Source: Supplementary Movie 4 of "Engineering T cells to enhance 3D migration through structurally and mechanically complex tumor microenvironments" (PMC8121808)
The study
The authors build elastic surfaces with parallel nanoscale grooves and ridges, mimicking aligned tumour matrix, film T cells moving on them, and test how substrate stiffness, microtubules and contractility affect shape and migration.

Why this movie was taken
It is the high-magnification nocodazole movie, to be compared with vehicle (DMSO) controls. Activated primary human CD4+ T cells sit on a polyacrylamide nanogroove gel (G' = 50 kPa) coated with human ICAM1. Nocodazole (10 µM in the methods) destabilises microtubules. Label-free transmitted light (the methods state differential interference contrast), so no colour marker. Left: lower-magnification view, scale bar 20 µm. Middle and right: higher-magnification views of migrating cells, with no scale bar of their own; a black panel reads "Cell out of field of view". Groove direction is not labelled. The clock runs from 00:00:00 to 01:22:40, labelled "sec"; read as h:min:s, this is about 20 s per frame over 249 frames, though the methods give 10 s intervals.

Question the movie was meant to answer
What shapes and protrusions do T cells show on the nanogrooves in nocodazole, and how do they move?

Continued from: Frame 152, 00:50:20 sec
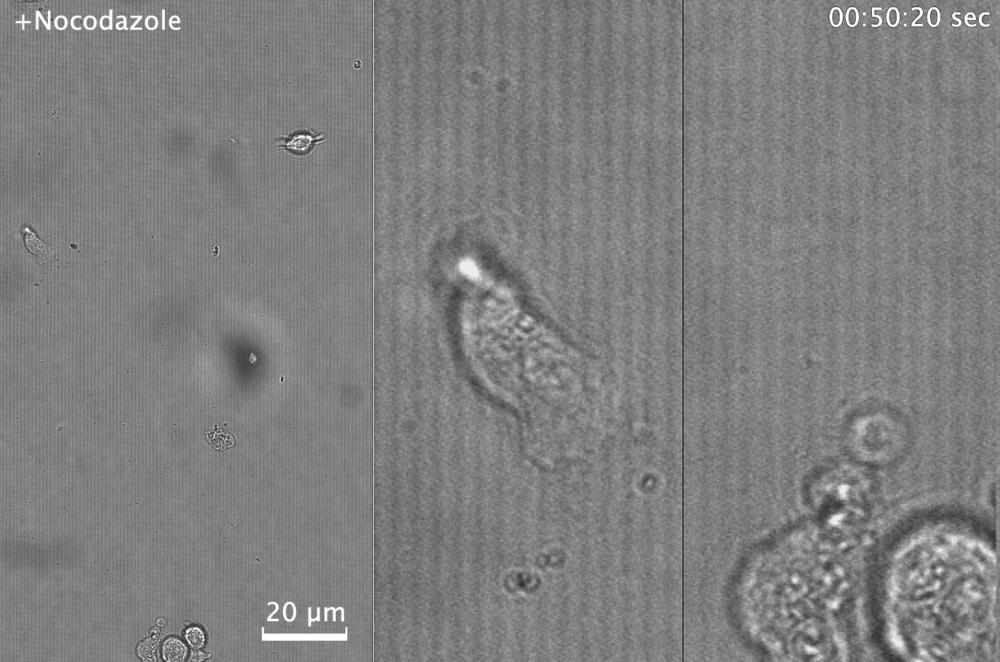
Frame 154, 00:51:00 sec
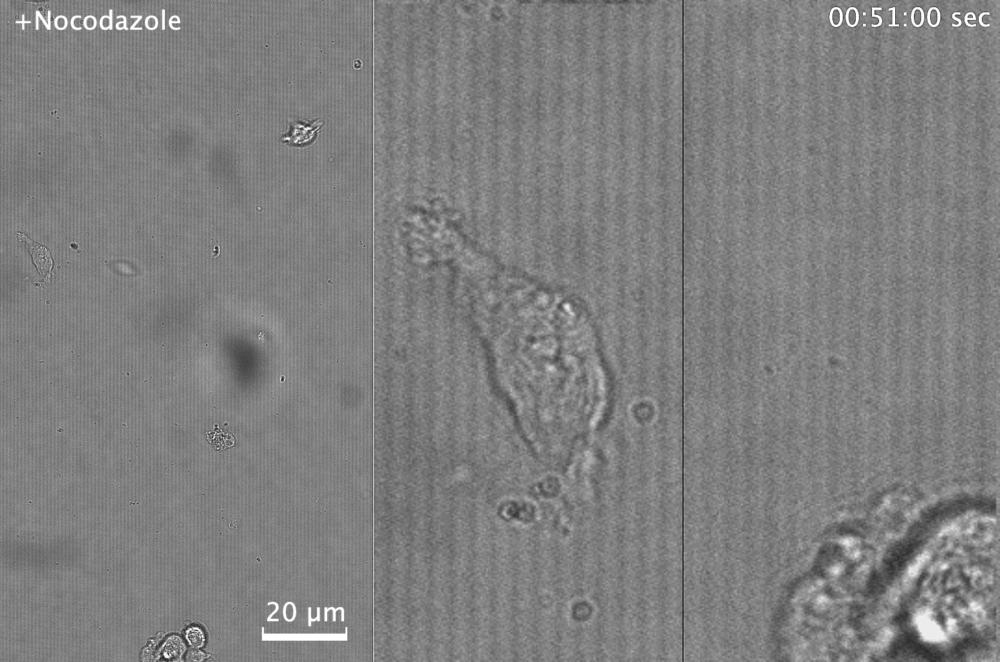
The second magnified T cell first stretches and then pours its body into the front. It lengthens by roughly 40% in 20 s, as the front advances while the knob shifts sideways by about 1.5 µm rather than forward. Over the next 20 s the knob follows by about 1.5 µm, and granules fill a swollen mid-body ahead of a long, narrow neck. Rear contraction probably pushes cytoplasm forward. The broad lamella has narrowed to a granular point with frayed tips, so protrusion is either retracting at its flanks or being remodelled; one frame cannot tell which. The knob now looks flat and lobed rather than refractile; it may have settled onto the gel, but a focus shift could contribute.

The first cell's rear accelerates past its stationary neighbour, moving about 1 µm and then 2 µm in successive 20 s steps. The round body speeds up with the knob at nearly constant spacing, which strengthens the case for a physical link, perhaps a membrane tether, over independent drift.

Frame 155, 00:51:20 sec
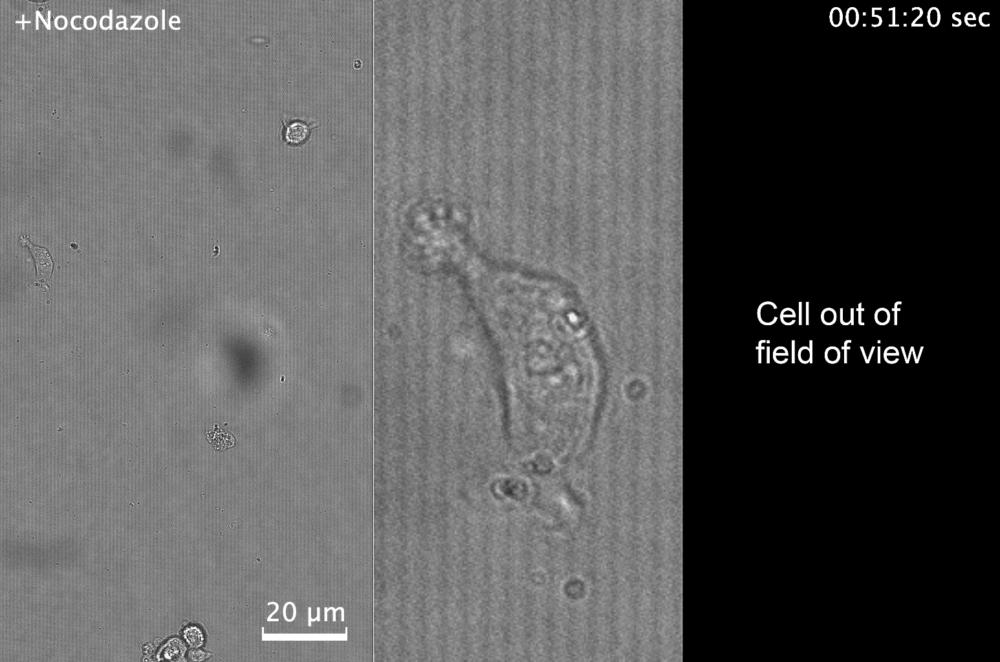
The second magnified T cell now moves forward almost as a unit, and cytoplasm keeps filling its front. Measured against small particles on the gel, the knob and a refractile vesicle in the body each advance about 1.2 µm (3-4 µm/min). The neck shortens and the pointed front of the granular body becomes blunter, consistent with rear contraction driving contents forward. A thin, granule-poor lobe now extends beyond the body, slightly farther than the frayed tip had reached, so the front was renewing itself. Two of the dark bodies there are stationary particles the cell is reaching, not protrusions.

A refractile cell elsewhere changes from angular to round within 20 s, keeping two thin spikes. Cortical contraction with adherent retraction fibres is likely, although a focus change could exaggerate it.

The first cell has left its magnified view, so its suspected tether cannot be tested further here.

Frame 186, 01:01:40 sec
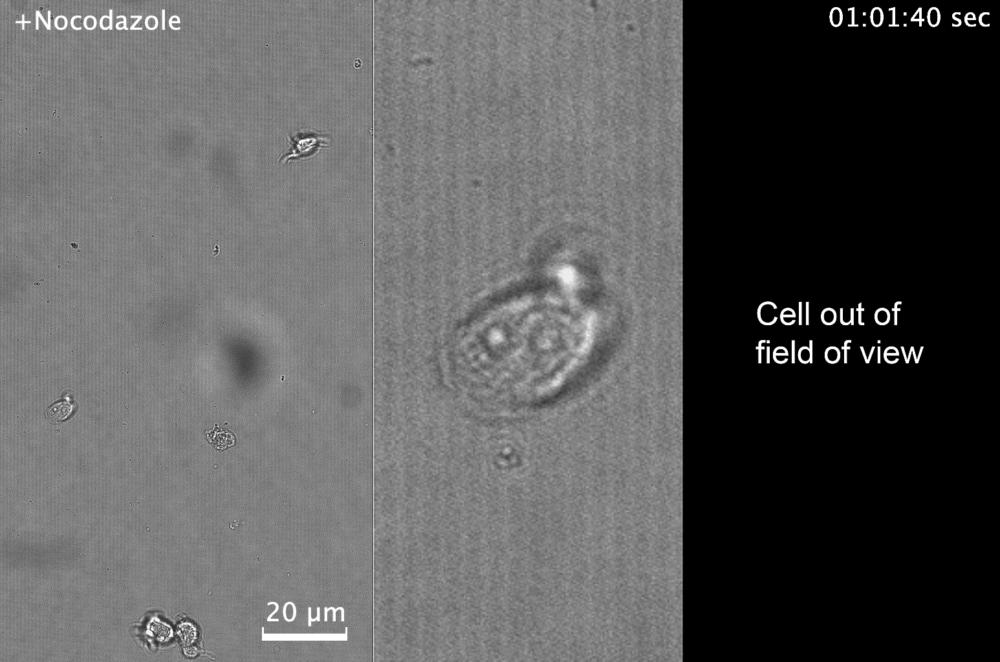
The second magnified T cell keeps its overall direction along the shared axis even though its front repeatedly remodels and its path weaves. It compacts by 53:00, sends a thin, granule-poor lobe obliquely by 54:40, then forms a wedge with a narrow front fold, and spreads a broad lamella with a curved ruffle by 58:20. After stretching by 60:00 it is a compact oval again, probably through repeated actin protrusion and actomyosin contraction. It covers about 35 µm at 3-4 µm/min. It strays about 12 µm to one side and then most of the way back, each swing following the side to which the front extends, so the net path ends within about 10° of the axis. That fits contact guidance averaged over several protrusion cycles rather than a fixed track.

The rear knob looks flat when the cell is most stretched and refractile when compact, so rear tension and rounding now explain its earlier flattening better than a focus shift. A short side arm beside it at 60:00 is gone now.

The formerly round, spiked cell elongates with thin processes at both ends but moves only about 4 µm: here, protrusion without a dominant front produces little travel.

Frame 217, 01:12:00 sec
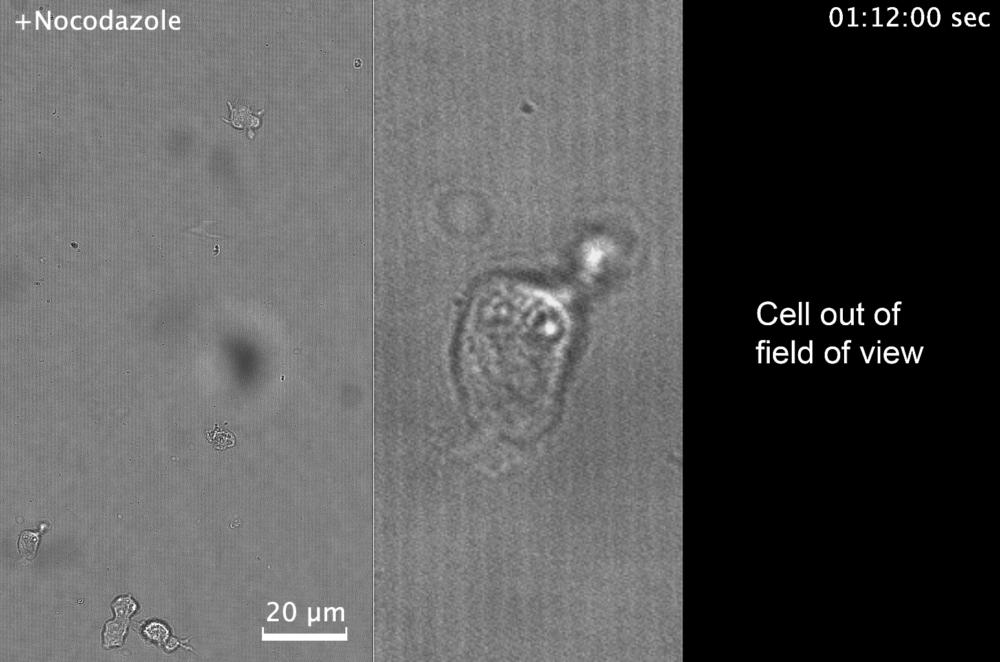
The second magnified T cell splits its front again, slows while split, and recovers one direction with the same rear. By 1:03:20 two granule-bearing arms diverge around a deep cleft, and the cell barely advances (1-2 µm/min). By 1:05:00 the body is flat and multilobed, with a rounded side lobe beside the knob. The arms then merge into a compact, waisted body by 1:06:40, probably through actomyosin retraction and cytoplasmic flow, and speed rises to 4-5 µm/min. The front later swings sideways, tapers to a narrow tip and is now a thin, frayed lamella. The cell's path bends with it, again suggesting steering from the front.

The spindle-shaped cell stays nearly put until about 1:08, then spreads into several arms and travels about 13 µm at 3-4 µm/min, largely across the shared axis. Multiple protrusions therefore need not prevent travel, and guidance is not followed by every cell. Of the two adjacent cells, one flattens into a dumbbell while its neighbour stays rounder with a trailing process.

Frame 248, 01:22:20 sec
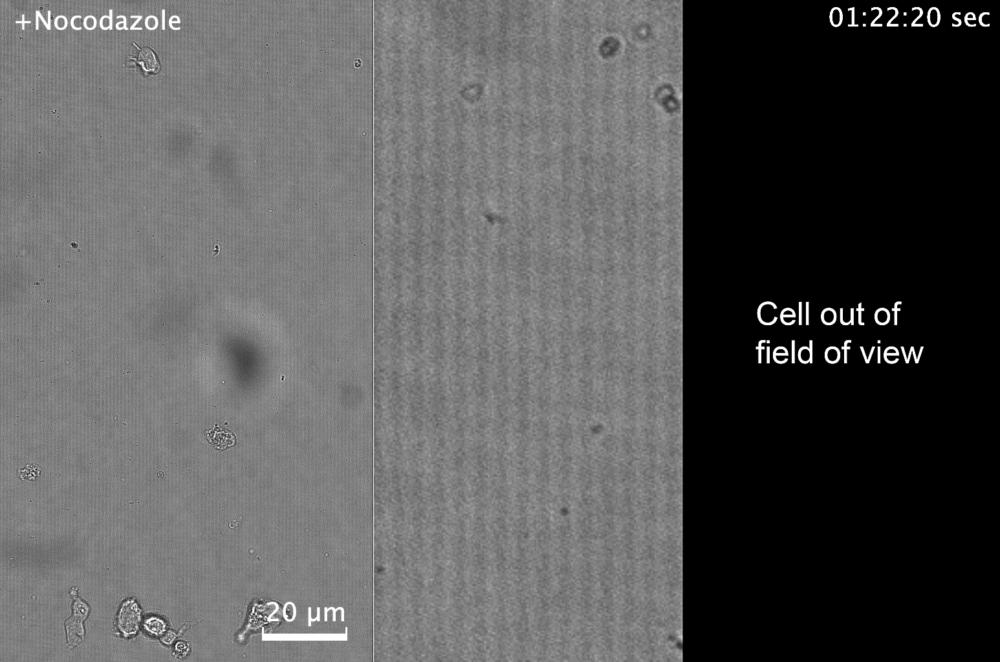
The second magnified T cell changes direction while its front repeatedly divides, and its rear realigns with the new heading. By 1:13:40 the lamella has been pulled in and the knob sits against a compact body. Its bright spot then moves across the back of the cell, partly within the outline, and by 1:15:20 the knob is on the opposite corner, with two granule-poor arms diverging ahead. Because the spot can be followed across, the rear probably slid along the cortex rather than being dissolved and rebuilt. The cell stays lobed until about 1:19, then elongates behind a broad, ridged front, probably as actomyosin withdraws the side lobes. It averages only about 2 µm/min, consistent with split fronts being inefficient. Its magnified view is now empty, as it was briefly at 1:17:40, but the cell is still visible in the overview, stretched between knob and front.

The many-armed cell becomes a smoother oval with spikes on its leading side. It travels about 26 µm, quickly, then slowly, then faster again, still largely across the shared axis. The dumbbell-shaped cell loses its waist without travelling, so shape change alone does not produce migration.

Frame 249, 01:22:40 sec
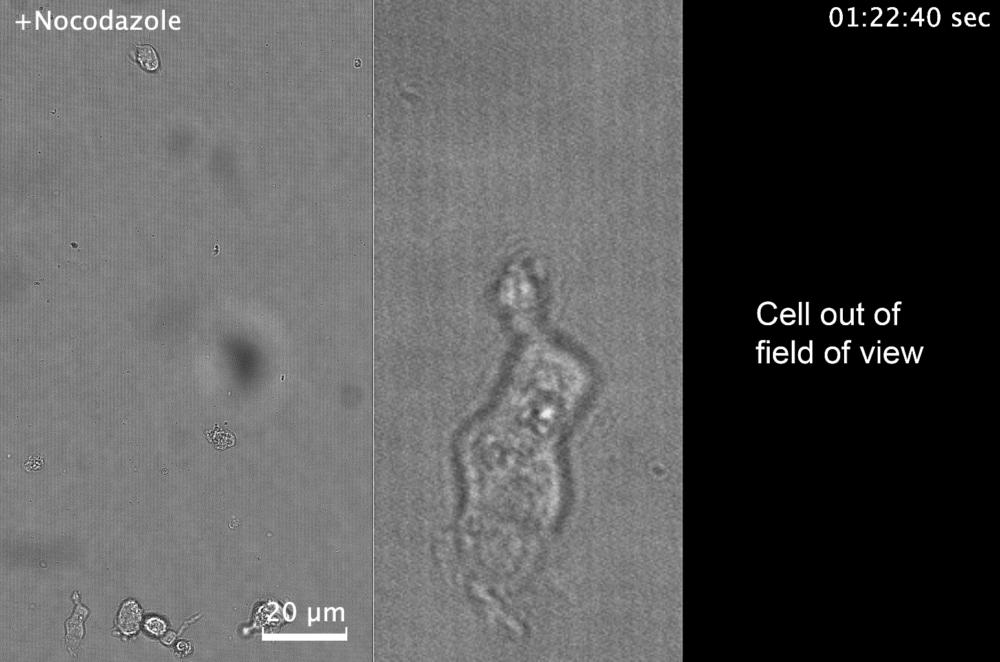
The second magnified T cell ends the movie stretching behind a single front. In the overview its tip advances about 2 µm in 20 s (roughly 6 µm/min) while the knob follows by less than 1 µm, so this is the protrusive phase of its cycle. The magnified view shows the cell again, so its absence last time was a gap in the display. The refractile knob sits on a narrow neck, the granular body bends along concave flanks, and a thin, granule-poor lamella ends in a frayed tip, probably actin-rich folds or spikes.

Other cells are in different phases. The cell beside the scale bar draws its tail in by about 2 µm and looks rounder, as rear contraction would produce. The oval cell has largely lost its leading spikes while still advancing, so those spikes are not needed at every step.

Throughout, T cells in nocodazole kept polarity, lamellae and motility despite repeated front splitting. Whether microtubule loss caused that splitting requires the DMSO comparison.

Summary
T cells crawl by coupling actin-driven protrusion at the front, LFA-1 adhesion to ICAM1 and actomyosin contraction at the rear; the movie shows the resulting shapes, not these molecules. In nocodazole, both magnified cells kept a granule-poor lamella ahead of a granular body and a trailing, uropod-like knob. They alternately stretched and compacted, mostly at 2-6 µm/min. The first cell split its front at 10:20-13:40, recovered one front by 20:40, and backed one branch again at 32:40-33:20. At 44:40-50:00 it worked its way around a neighbour. The second cell wove along the axis at 51:20-1:01:40, stalled with two arms at 1:03:20, and turned after 1:13:40 as its knob slid to another corner. It ended stretching behind one front (1:22:40). Fronts were repeatedly chosen and discarded, while the rear persisted but was repositioned several times. Despite these swings, net travel was strongly directed: the first cell moved about 144 µm in 41 min and the second about 135 µm in 47 min, each within about 6° of the probable groove axis. A third cell reversed along that axis, while the spindle-shaped cell crossed it, so guidance was strong but not universal.

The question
Largely answered for shape and movement. T cells in nocodazole formed wedges, elongated forms, compact ovals and forked shapes, with thin lamellae, frayed tips, side arms and knobbed rears (33:20, 44:40, 51:20, 1:22:40). They moved by protruding and then drawing up the rear, clearest at 44:20-44:40 and 50:20-51:20, and turned by swinging the front or backing one branch (33:20). A lobed cell (33:20) moved at roughly 10 µm/min, but blebbing migration and passive drift cannot be separated. Elsewhere, nocodazole-treated T cells on ICAM1 lost stable fronts and uropods, blebbed and turned often through RhoA/ROCK (PMC2808253). The split fronts and lobed cell here fit that, but the lasting polarity and directed paths do not; the grooves may supply the direction. In the companion DMSO movies, several cells spread wide lamellae with many spikes around much of their edge, and one magnified cell changed shape repeatedly without a lasting rear knob, so the cells here look narrower and more clearly polarised. That contrast is by eye and from few cells. This movie has no microtubule label or contractility readout, and the groove axis is inferred from a fluorescence view of the same field.

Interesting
1. Losing fronts were withdrawn despite nocodazole, sometimes within about a minute (32:40-33:20). Actomyosin may suffice to settle front competition. In support, T cells given nocodazole plus the myosin II inhibitor blebbistatin often kept several protrusions at once (PMC2808253). The withdrawals are clear; the mechanism is a guess. Test: image F-actin, myosin II and microtubules, scoring split duration in DMSO, nocodazole, and nocodazole plus blebbistatin or a ROCK inhibitor.

2. A round body travelled with the first cell's knob, swinging around it (50:20) and speeding up with it at nearly constant spacing (51:00). It could be a tethered fragment or vesicle, or attached debris. A physical link is moderately likely, but no tether was visible. Test: membrane dye with high-resolution imaging, then laser cutting.

3. Fronts swung widely, yet net paths stayed on the probable groove axis (first cell 07:00-50:00, second 35:20-1:22:40). Guidance may act by selecting which front survives, rather than by restricting where fronts form. The paths are measured; the mechanism is a guess from two cells. Test: score the angle of every new branch and its survival on grooves and on flat gels, with and without nocodazole.

